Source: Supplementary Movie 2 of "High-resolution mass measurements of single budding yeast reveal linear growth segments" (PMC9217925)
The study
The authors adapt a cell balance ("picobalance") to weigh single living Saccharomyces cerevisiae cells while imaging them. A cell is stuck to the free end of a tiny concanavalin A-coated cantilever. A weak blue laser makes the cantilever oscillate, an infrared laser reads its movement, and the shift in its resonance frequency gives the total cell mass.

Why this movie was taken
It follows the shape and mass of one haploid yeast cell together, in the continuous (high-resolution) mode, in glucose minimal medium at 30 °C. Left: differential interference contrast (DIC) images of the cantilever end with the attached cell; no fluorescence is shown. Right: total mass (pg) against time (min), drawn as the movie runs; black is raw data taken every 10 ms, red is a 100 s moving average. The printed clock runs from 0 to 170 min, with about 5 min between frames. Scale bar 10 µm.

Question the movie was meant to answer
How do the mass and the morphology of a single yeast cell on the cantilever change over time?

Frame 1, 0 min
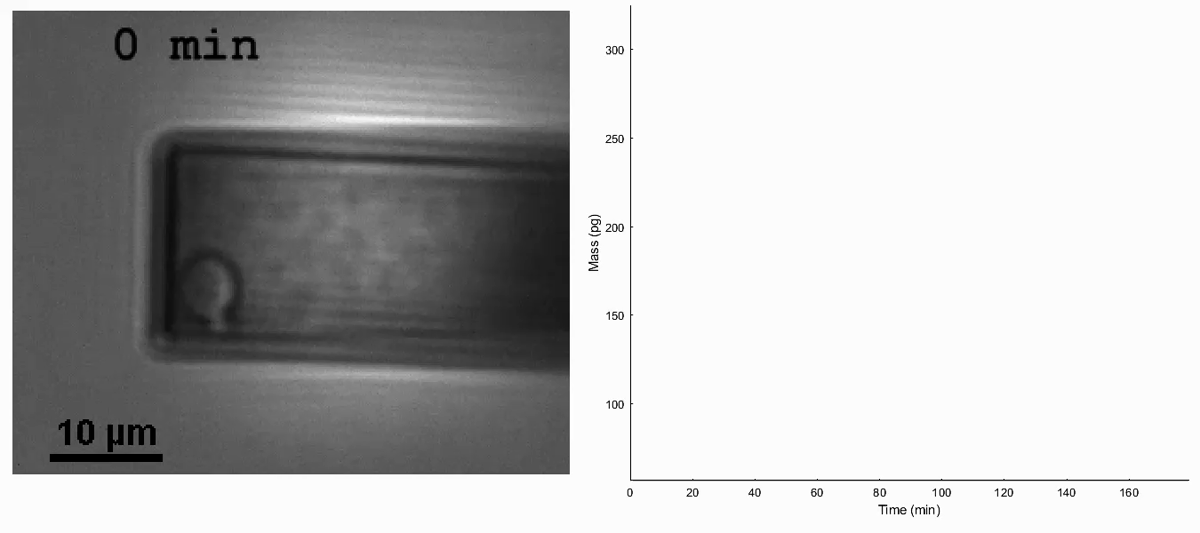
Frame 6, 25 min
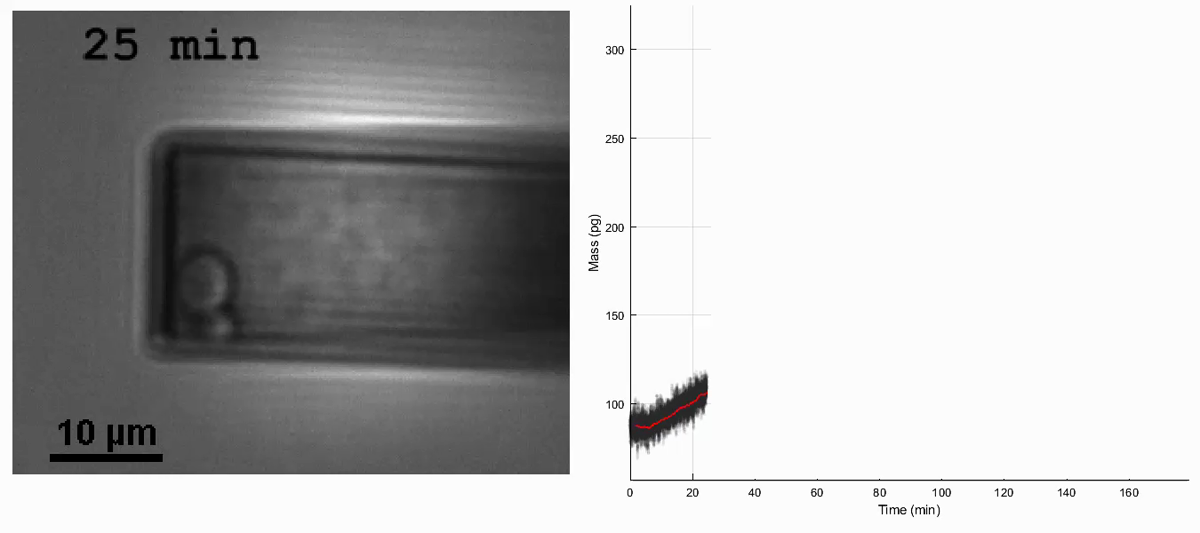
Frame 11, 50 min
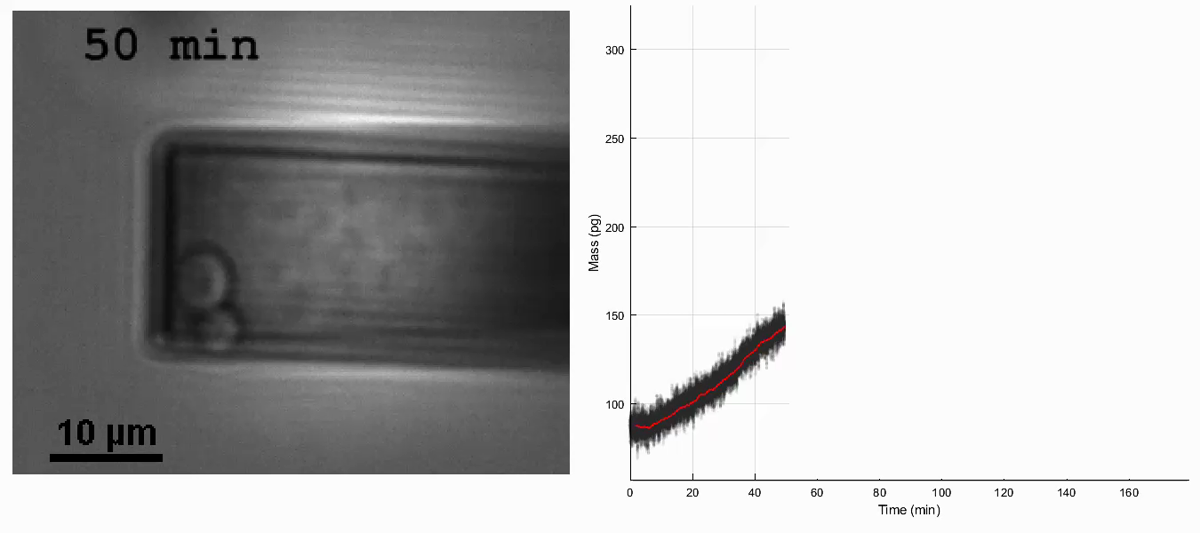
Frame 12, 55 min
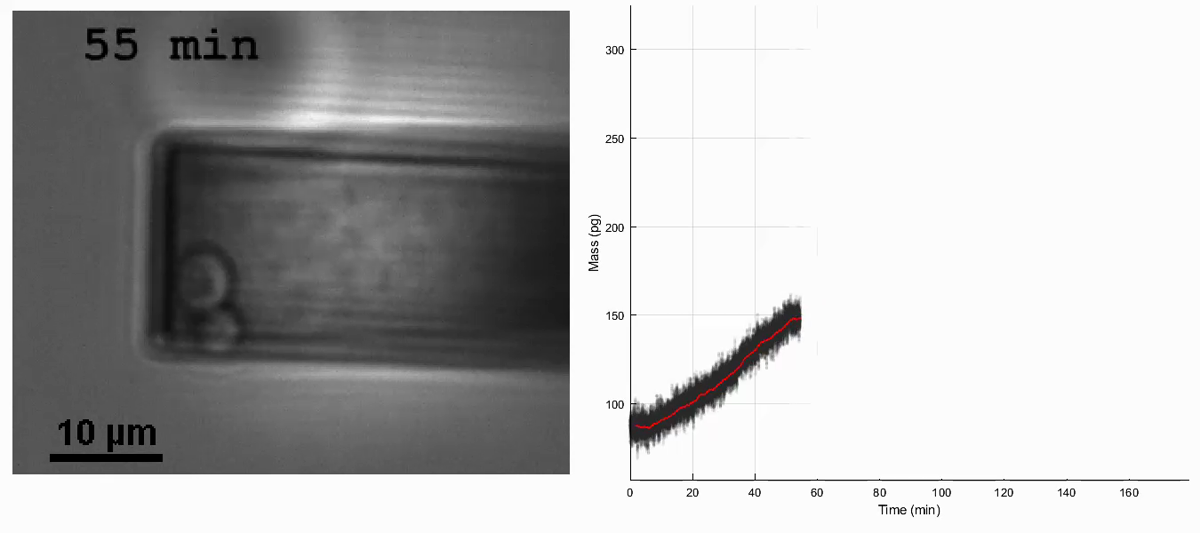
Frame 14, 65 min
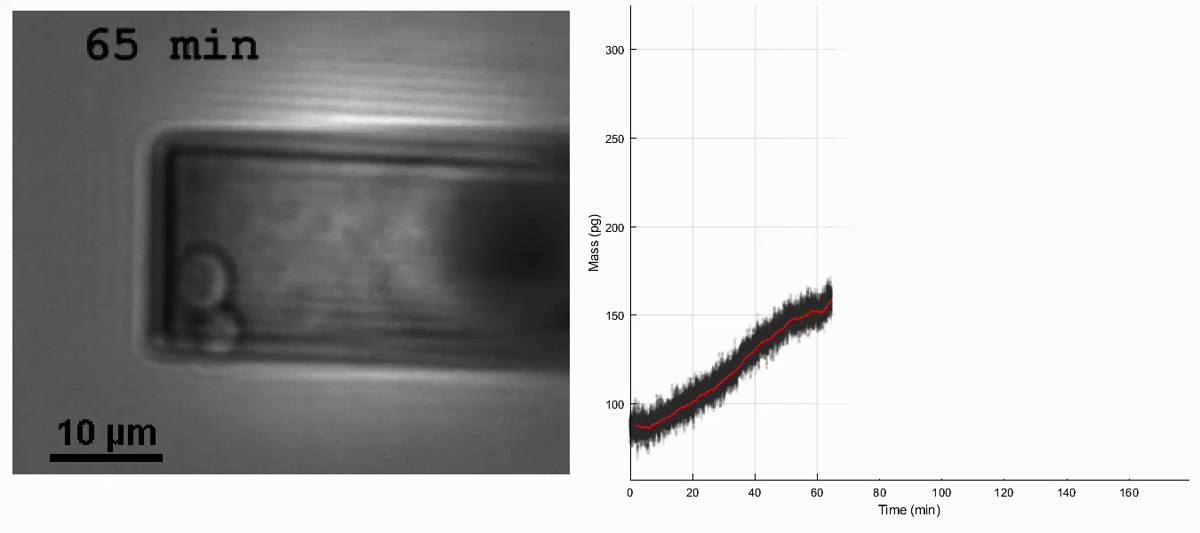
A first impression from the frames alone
Mother plus two daughters gain mass no faster in pg/min than the single budded mother did, so growth per unit mass falls by more than half. Seen: about 87 to 148 pg between about 6 and 53 min (about 1.3 pg/min), and about 187 to 287 pg between 72 and 170 min (about 1.0 pg/min), with more cells attached. Calculated from these rounded readings, the specific rate falls from about 1.1% to about 0.45% per min (apparent doubling about 1 h, then over 2.5 h). Removing a step of roughly 20 pg barely changes this. Inference: the first daughter may contribute little growth, the cells may be stressed by light, oscillation or local nutrient supply, or growth may be linear per budding cycle. An inflated early rate is also possible, since about 1 h is fast for minimal medium.

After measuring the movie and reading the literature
Yeast family's growth per unit mass falls
On a tiny cell balance, one yeast mother with two daughters gained mass at roughly the same rate as the mother had with her first bud, so growth per unit of measured mass fell by about 40-65% depending on the window; the cause is untested and the mass scale is doubtful.

What cannot be tested comes first: these files give one total mass for one cell family, so neither each cell's share nor the cause can be measured.

A growing yeast family should gain mass faster as it gains cells, if every cell grows in proportion to its size. In this one family it largely does not. The digitised trace rises at 1.37 pg/min while the mother carries her first bud (6-53 min) and at 1.06 pg/min once mother and daughters are together (72-170 min), although measured mass has doubled; growth per unit mass falls from 1.19 to 0.46% per min. The first reader's numbers are right.

The comparison is uneven, because the early window is all bud growth and leaves out the slow stretch at 53-65 min. With windows matched by bud age, fitted slopes in the second cycle are 76-87% of the first, and end-to-end gains are similar (60 against 47-62 pg in 53 min). From one bud emergence to the next, the second cycle is slightly slower (1.13 against 1.22 pg/min) or, without the 69-min jump, 19% faster (against 0.95). The sound statement is 'roughly the same gain per budding cycle', with a specific fall of 38-66%.

The simplest biology is that the mother feeds one bud at a time while barely growing, and the first daughter stays unbudded. Only one bud is ever visible, and the paper says, for another cell, that volume changes only in the bud. Against this, the first daughter appears to enlarge, though her focus changes. This explanation is inferred.

The mass scale is the main weakness. A bud holding the 65 pg gained by 60 min would need to be about 4.8 µm wide; it measures about 3.0-3.7 µm. Trace mass rises 3.3-fold, optical volume about 2.1-fold. The excess appears in both cycles, so an inflated early slope is not shown. A position error of about 11% is too small alone. Progressive stress is less likely: the slope at 130-170 min is no lower than before.

Specific rate falls in 3 of 5 other movies (1, 3, 4), usually by less; in Movie 1 the absolute rate rises. Movie 5 reverses, after an attachment change; Movie 6 is a high-laser arrest.

The paper plots the trace and appears to fit the first cycle. Its population plot shows rate rising with mass, with an intercept implying some specific fall. It does not compare generations. Linear per-phase rates are used elsewhere. This is a modest new case of a known kind.

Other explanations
1. Mass readout error (about 0.35 as main cause, and very likely a contributor). For: a 23-30 pg jump with the daughter moving to the cantilever edge, and a dip at 140 min; trace rises 3.3-fold against about 2.1-fold optical volume; one cell position is entered per measurement. Against: the simple position effect is only about 11% between cells 5.2 and 7.6 µm from the tip (calculated, a check, assuming a 65 µm beam); excess over optics appears in both cycles, so an early-only inflation is not shown. Changing coupling with attachment is not excluded and not testable here.
2. Progressive stress from light, oscillation or nutrients (about 0.15). For: growth stopped in Movie 6 at raised laser power (0.03 pg/min after 60 min). Against: the mother rebuds, the slope does not decay (1.22 pg/min at 130-170 min, 1.07 at 98-130 min), and the paper reports no effect at 8 µW. No laser-off control for this cell.
3. First daughter does not grow (about 0.1 as the whole cause). Against: its outline enlarges, though a focus change confounds this.

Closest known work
Nearest: PMC9217925 (source, opened): same trace; linear segments; rate only weakly tied to mass within one budded phase. Left as new: only the comparison of two successive cycles in one family.
PMC6085122 (passages opened): uses linear growth rates for unbudded and budded periods in single yeast by volume, mother and bud separate. Differs: volume, no family total.
PMC6315284 (passages opened): S/G2/M growth goes mainly into the bud; treats cells as growing exponentially, which would predict faster total growth with more cells.
PMC9970877 (passages opened): biosynthesis rates change through the cycle; cites the picobalance paper as agreeing. No family-total rate.
No paper found comparing total-mass rates over successive budding cycles on a balance (five searches; titles and abstracts only).

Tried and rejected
Circle fits, dark-ring fits and ray-edge fits to the cells: the mother inner-edge fit failed after about 85 min (locked on to inner structure), the fixed-centre ray fit gave a falsely shrinking mother as she drifted, and the ring fit ran larger (about 6 µm mother) and unstable for the first daughter. The first daughter could not be followed through its focus change at 70 min, so no per-cell growth rates are claimed. Full bud-to-bud windows tested window choice: the pg/min difference vanishes or reverses, the specific fall remains at 38-48%. Cell-position error calculated: too small alone. A stress decline was tested by later slopes, which do not decay.

